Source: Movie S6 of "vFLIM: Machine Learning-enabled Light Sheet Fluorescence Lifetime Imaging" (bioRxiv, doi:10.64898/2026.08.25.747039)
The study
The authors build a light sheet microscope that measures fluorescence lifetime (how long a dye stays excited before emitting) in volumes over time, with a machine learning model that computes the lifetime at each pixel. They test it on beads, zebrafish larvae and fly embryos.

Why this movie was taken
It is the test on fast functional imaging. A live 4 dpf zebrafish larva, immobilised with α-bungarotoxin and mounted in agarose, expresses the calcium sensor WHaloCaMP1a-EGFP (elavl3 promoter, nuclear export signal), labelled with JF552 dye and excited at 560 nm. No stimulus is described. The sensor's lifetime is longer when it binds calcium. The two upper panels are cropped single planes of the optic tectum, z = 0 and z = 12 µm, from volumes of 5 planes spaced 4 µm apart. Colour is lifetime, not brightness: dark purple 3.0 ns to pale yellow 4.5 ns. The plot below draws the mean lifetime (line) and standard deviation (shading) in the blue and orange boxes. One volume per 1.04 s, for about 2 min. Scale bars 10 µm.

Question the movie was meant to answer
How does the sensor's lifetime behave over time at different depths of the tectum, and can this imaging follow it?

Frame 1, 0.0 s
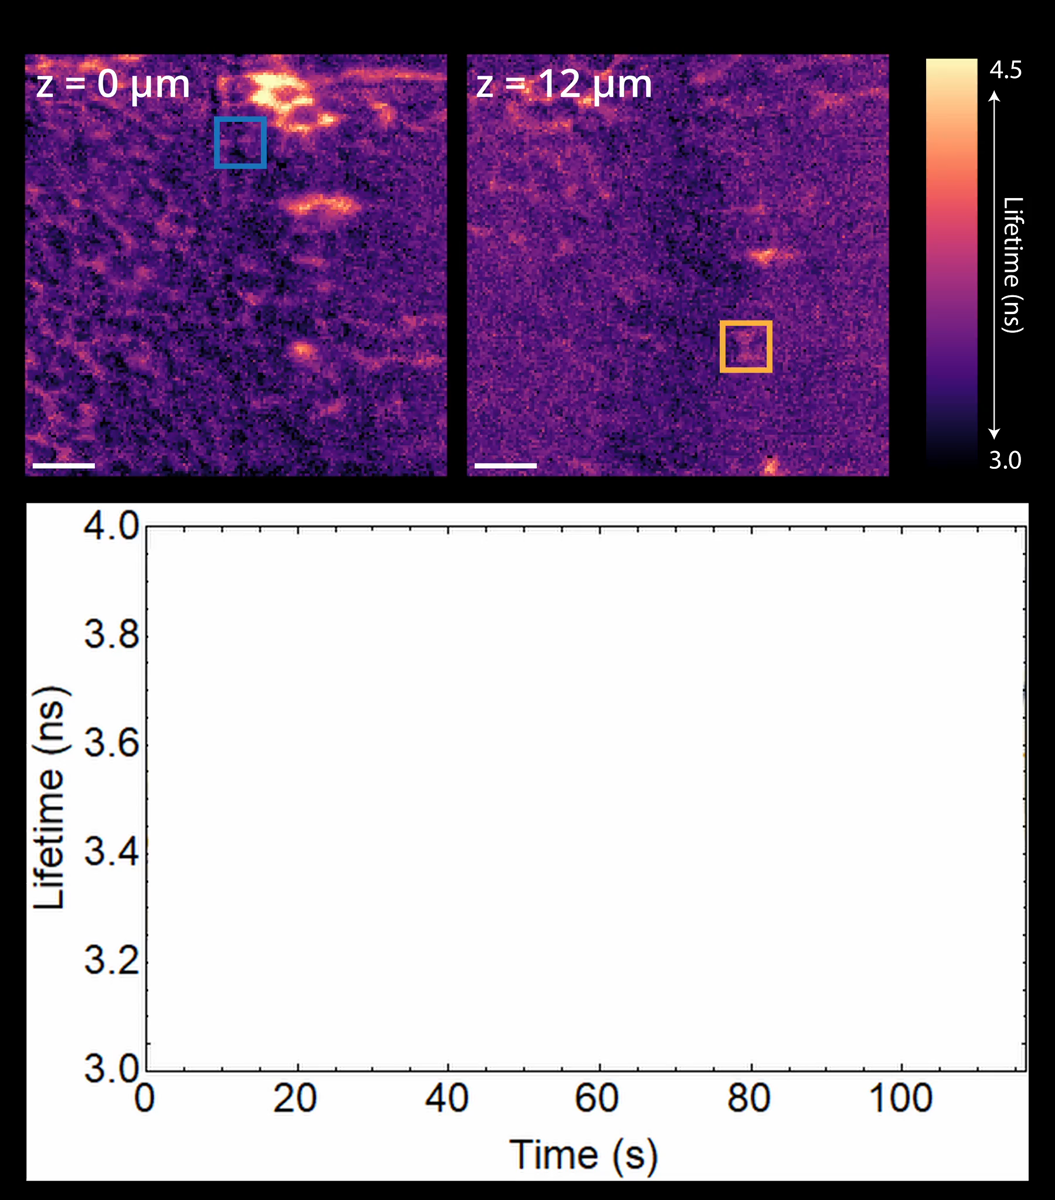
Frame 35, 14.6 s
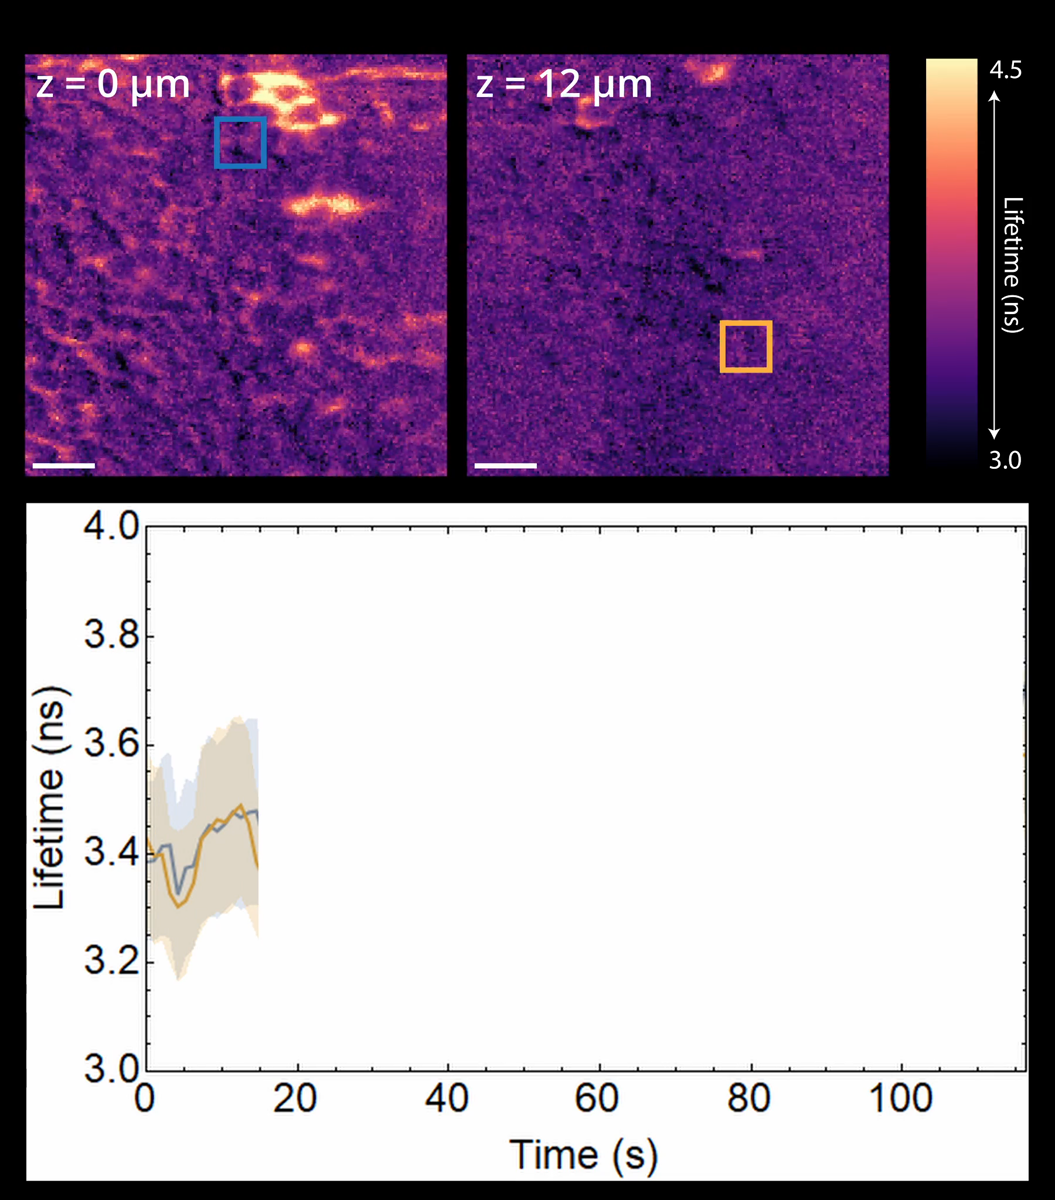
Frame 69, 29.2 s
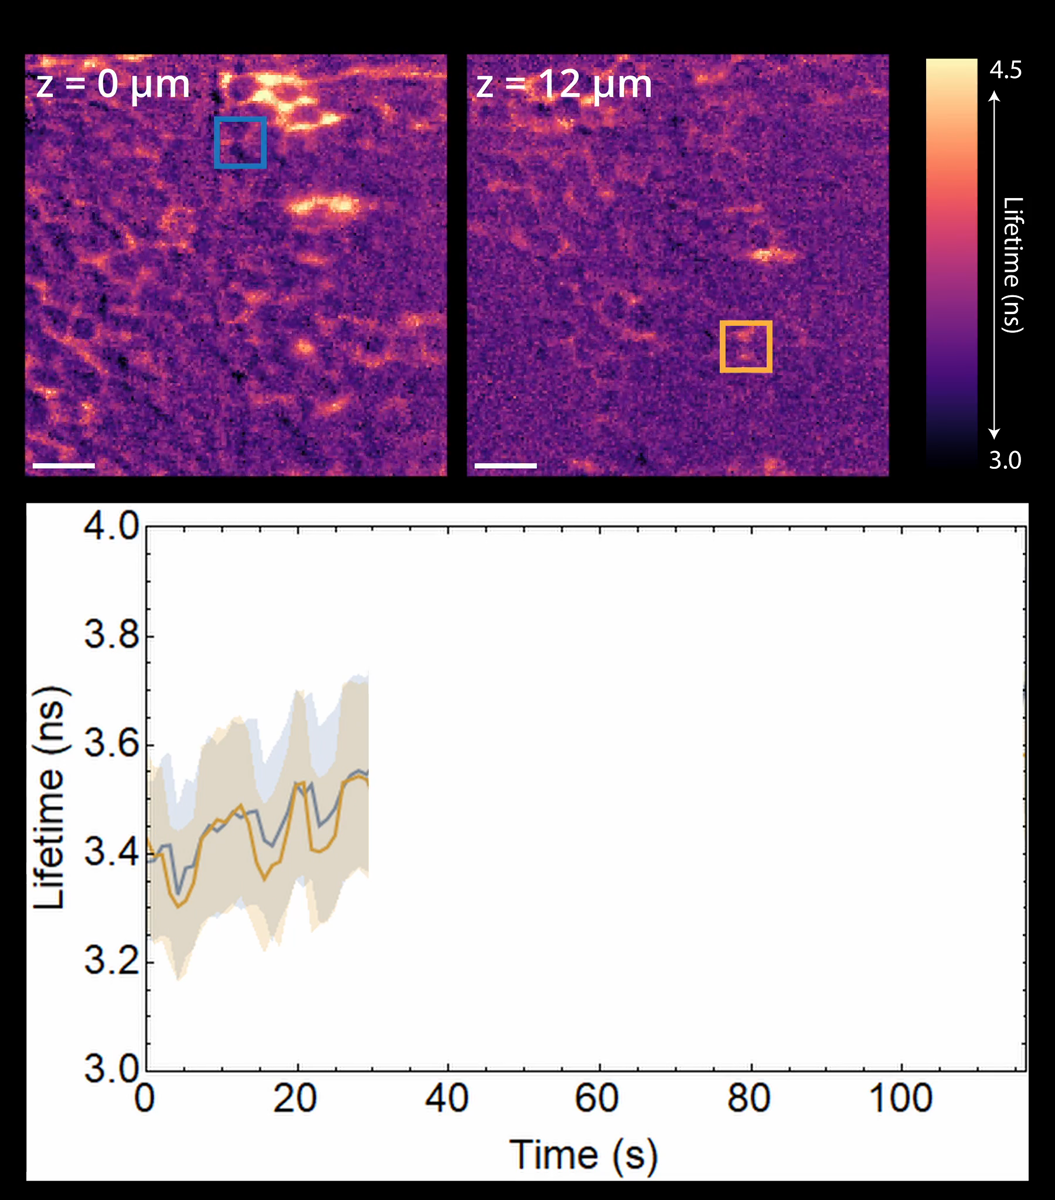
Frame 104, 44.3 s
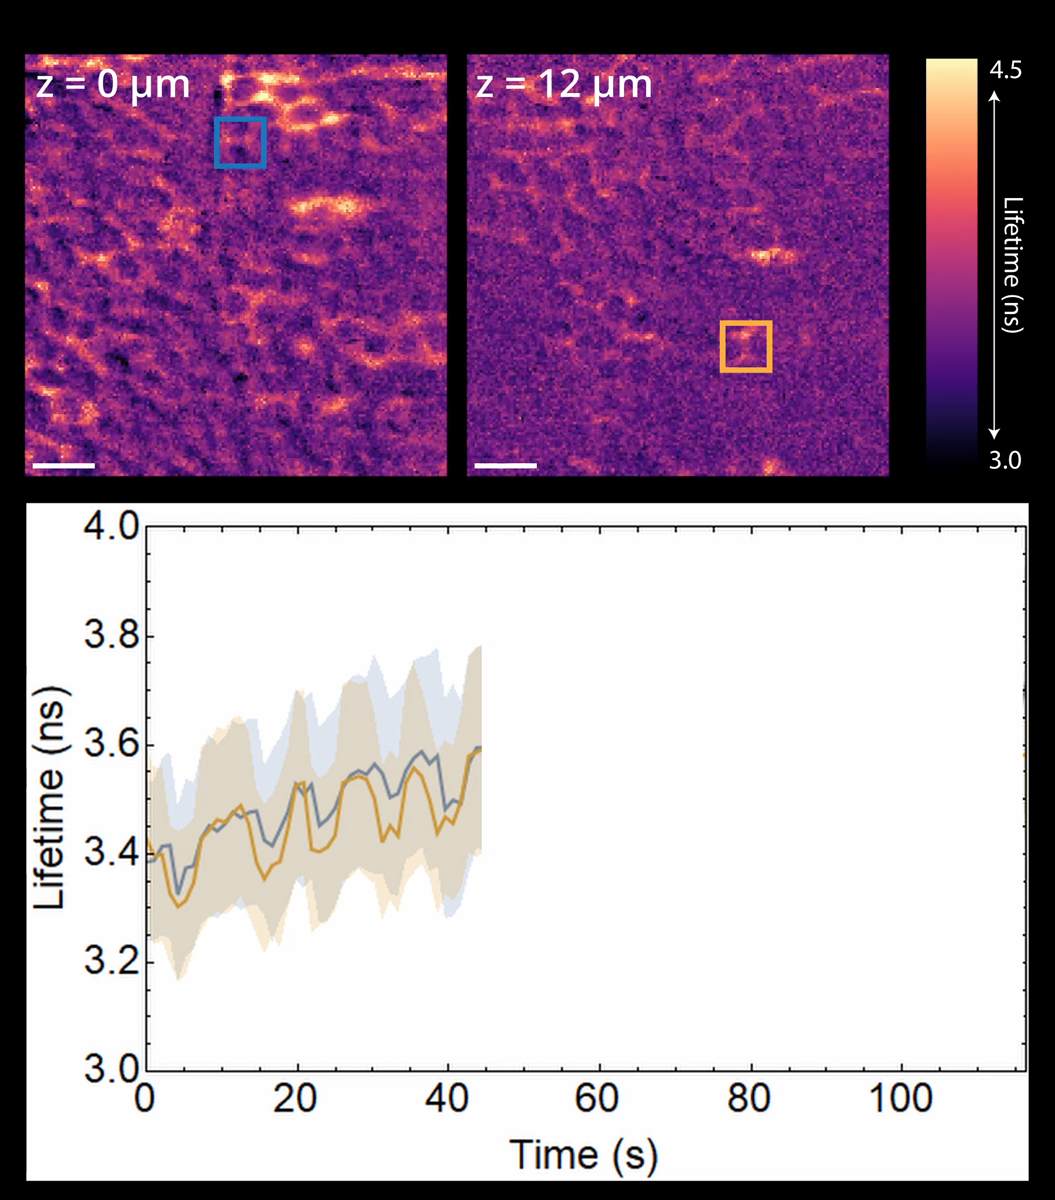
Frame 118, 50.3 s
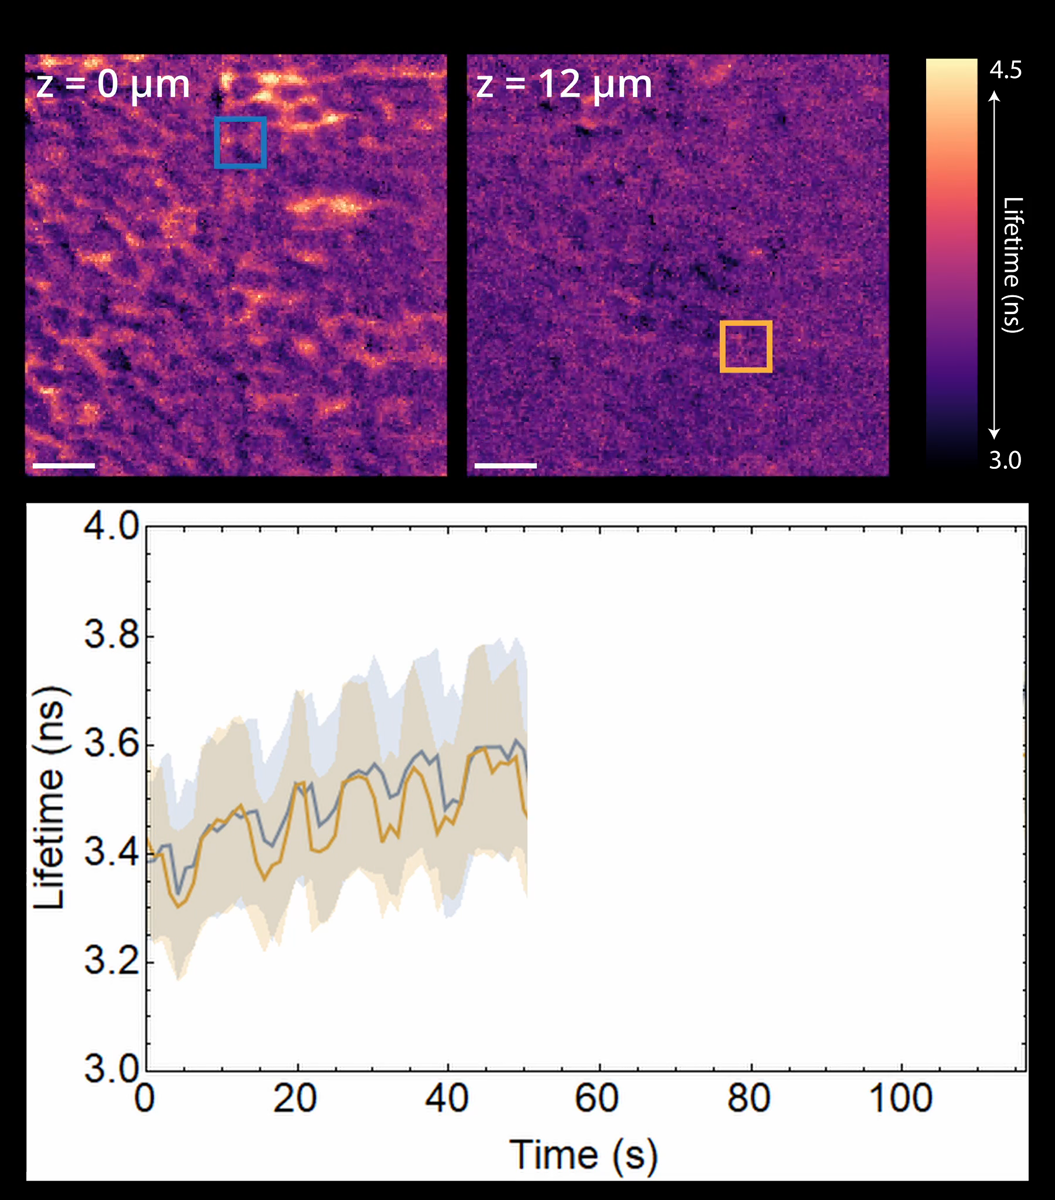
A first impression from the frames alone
The displacement alternates between two preferred states, with the 12 µm plane ahead on both departure and return. Seen: dips recur every 7-15 s despite neuromuscular block. The tissue spends several seconds in each of two recognisable states with short transitions, and the deeper plane usually changes first in both directions, often by one volume and sometimes about two. Established: planes in a volume are exposed at different times. If planes are scanned from 0 to 16 µm, the 12 µm plane is exposed about 0.6 s after the surface one, so even a genuine slow movement would show it earlier in volume number. A two-volume lead needs more. Inference: options are an aliased heartbeat, smooth-muscle gut movement (not blocked by α-bungarotoxin), blood-vessel or ventricular volume changes, tissue deforming from below, or stage/scanner instability. The plateaus fit a pulse-like or two-position movement better than a pure sine wave.

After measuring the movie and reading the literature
Deep layer's apparent lead fits its exposure order
In one fish-brain movie the image flips between two looks about every ten seconds, and the deeper layer seems to flip first by about 0.9 seconds in all 24 flips, most simply because the microscope photographs that layer later in each stack, although the exact timing of the layers is not published.

The test that would settle this cannot be run: the paper gives no plane order or plane timestamps, and only two of five planes are in the movie. Everything below concerns one larva.

The tectum does alternate between two recognisable pictures. Among the 113 real volumes, a pattern score that ignores mean lifetime forms two clusters at both depths, with 12% of volumes in between; a sine wave would put 35% there. The low state lasts about 4 s and the high state is more variable, giving cycles of 6.8-13.7 s.

It is not shown to be a displacement. A sideways shift of up to 0.4 µm does not make the two pictures match, although the method recovers a known shift of about 1 µm. Features vanish and dark pits appear. Focus change, local warping, or movement during the 30-step gate sweep could all do this, and without intensity images they cannot be separated.

The deeper panel leads in 24 of 24 transitions, by 0.85 volume, and by 0.82-0.85 in each quarter of the field. The suspected two-volume lead is not supported: one of 24 in whole-volume counts, and 1.18 when interpolated. Fig. 6 shows what looks by eye like the same plane and box labelled z = 16 µm, whereas the movie says 12 µm. As the fifth of five evenly spaced planes it would be exposed 0.8 volume late, and a simulated shared switch then gives a lead of 0.80 ± 0.04; a 12 µm plane would give 0.60 ± 0.04. No spread through the brain is then needed. If planes were instead taken back to back at 60 ms, this account fails.

A strobed heartbeat is not excluded. With evenly spaced planes it predicts quite different leads, but with tuned timing it reproduces the lead, edges and irregularity. The lead shrinks slightly with cycle length, which fits neither model well: 2% of slow-switch runs and 0-0.5% of heartbeat runs reach that slope. In both models the lead is a sampling effect. The sample stage moves for every stack, so instrument movement is also possible, though edges of about 1 s argue against sudden jumps.

The paper plots these traces and attributes them to calcium binding. A pattern change across the whole field at both depths makes that doubtful, but the movie cannot settle it, and no other movie samples fast enough to test repetition.

The depth lead is best read as an acquisition effect. Useful by-products are the depth-label clash and the warning that the plotted dips coincide with a change in the picture itself.

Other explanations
1. Aliased heartbeat (about 30% for the switching; not excluded). For: with tuned plane timing (2.02 Hz and 0.54 s; 2.98 Hz and 0.36 or 0.70 s) simulations reproduce the lead (0.86-0.87), the intermediate share (11%) and the cycle irregularity. Against: with evenly spaced planes it predicts +2.6, -1.4, -3.1 or +4.7 volumes between about 1.8 and 3 Hz. It predicts lead against cycle-length slopes of +0.02 to +0.06 ± 0.03; measured -0.069, reached in 0-0.5% of runs. But the slow model also fits that slope poorly (2%), so this is weak evidence. Even if true, the lead is still a sampling effect.

2. Stage or settling instability (about 15%). For: this stack was made by moving the sample stage. Against: instantaneous jumps leave about 1% intermediate volumes, 12% seen. Slow controller drift is not excluded.

3. Movement during the 60 ms gate sweep creating false lifetime differences. For: gate delays are taken in sequence; paired light/dark edges and dark pits in the low state; skew +0.72 to +0.08 and +1.17 to -0.78. Against: gradient terms add only 2-6% of variance. Compatible with 1 and 2.

4. Synchronous calcium, the authors' reading (about 10%). For: mean lifetime falls with the pattern (r = 0.94, 0.98). Against: whole field, both depths, abrupt both ways, with the pattern itself changing. Not tested against intensity.

5. Spread upward from below (about 6%). Lead left after a 0.8-volume schedule is 0.05 ± 0.05; after a 0.6 schedule (true 12 µm) about 0.25 volume, 0.26 s.

6. Gut or vessel volume change: no evidence for or against here.

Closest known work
Nearest opened: PMC11466818 (passages), the WHaloCaMP paper. Same sensor, with another dye, and spontaneous forebrain FLIM in zebrafish at one frame per second. Its lifetime events match intensity and are single-cell; the passages do not describe a field-wide two-state switch or depth lag. What is left as new is only a technical point about this recording: the lead, its size, and the depth-label clash.

PMC13250515 (opened, passages): gated SPAD lifetime imaging in beating heart cells, described as motion-resistant because each frame holds complete lifetime information. The present method sweeps 30 gates in sequence, so that protection need not carry over (inference).

PMC6158350 (opened, passages): light-sheet zebrafish brain imaging where blood-cell shadows make false signals. Similar warning, different mechanism.

PMC7318612 (abstract only): axial motion mimicking activity in mouse imaging.

That planes of a stack are exposed at different times is established knowledge.

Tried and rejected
- Out-of-step frames as cause of the lead: both panels update together.
- Global lateral slide between states: rejected, with a synthetic shift as control.
- Low state as a gradient (emboss) version of the high state: small gain in fit, inconclusive.
- Low state of one plane matching the other plane: best correlation at most 0.17, no sign of a 12-16 µm focus jump.
- Lead changing through the movie: 0.82 then 0.87.
- Lead depending on threshold, region or score: pattern-based lead stable, mean-lifetime lead noisier.
- My first use of the slope test against aliasing (predicted slope +0.09): simulation showed the prediction was too strong and the test is weak, so I withdrew it as a main argument.
- Movie S3 searched by eye for periodic tearing: the view does not allow a test.
- Searches on heartbeat, aliasing, 0.1 Hz tectal rhythms and plane timing found no direct precedent.

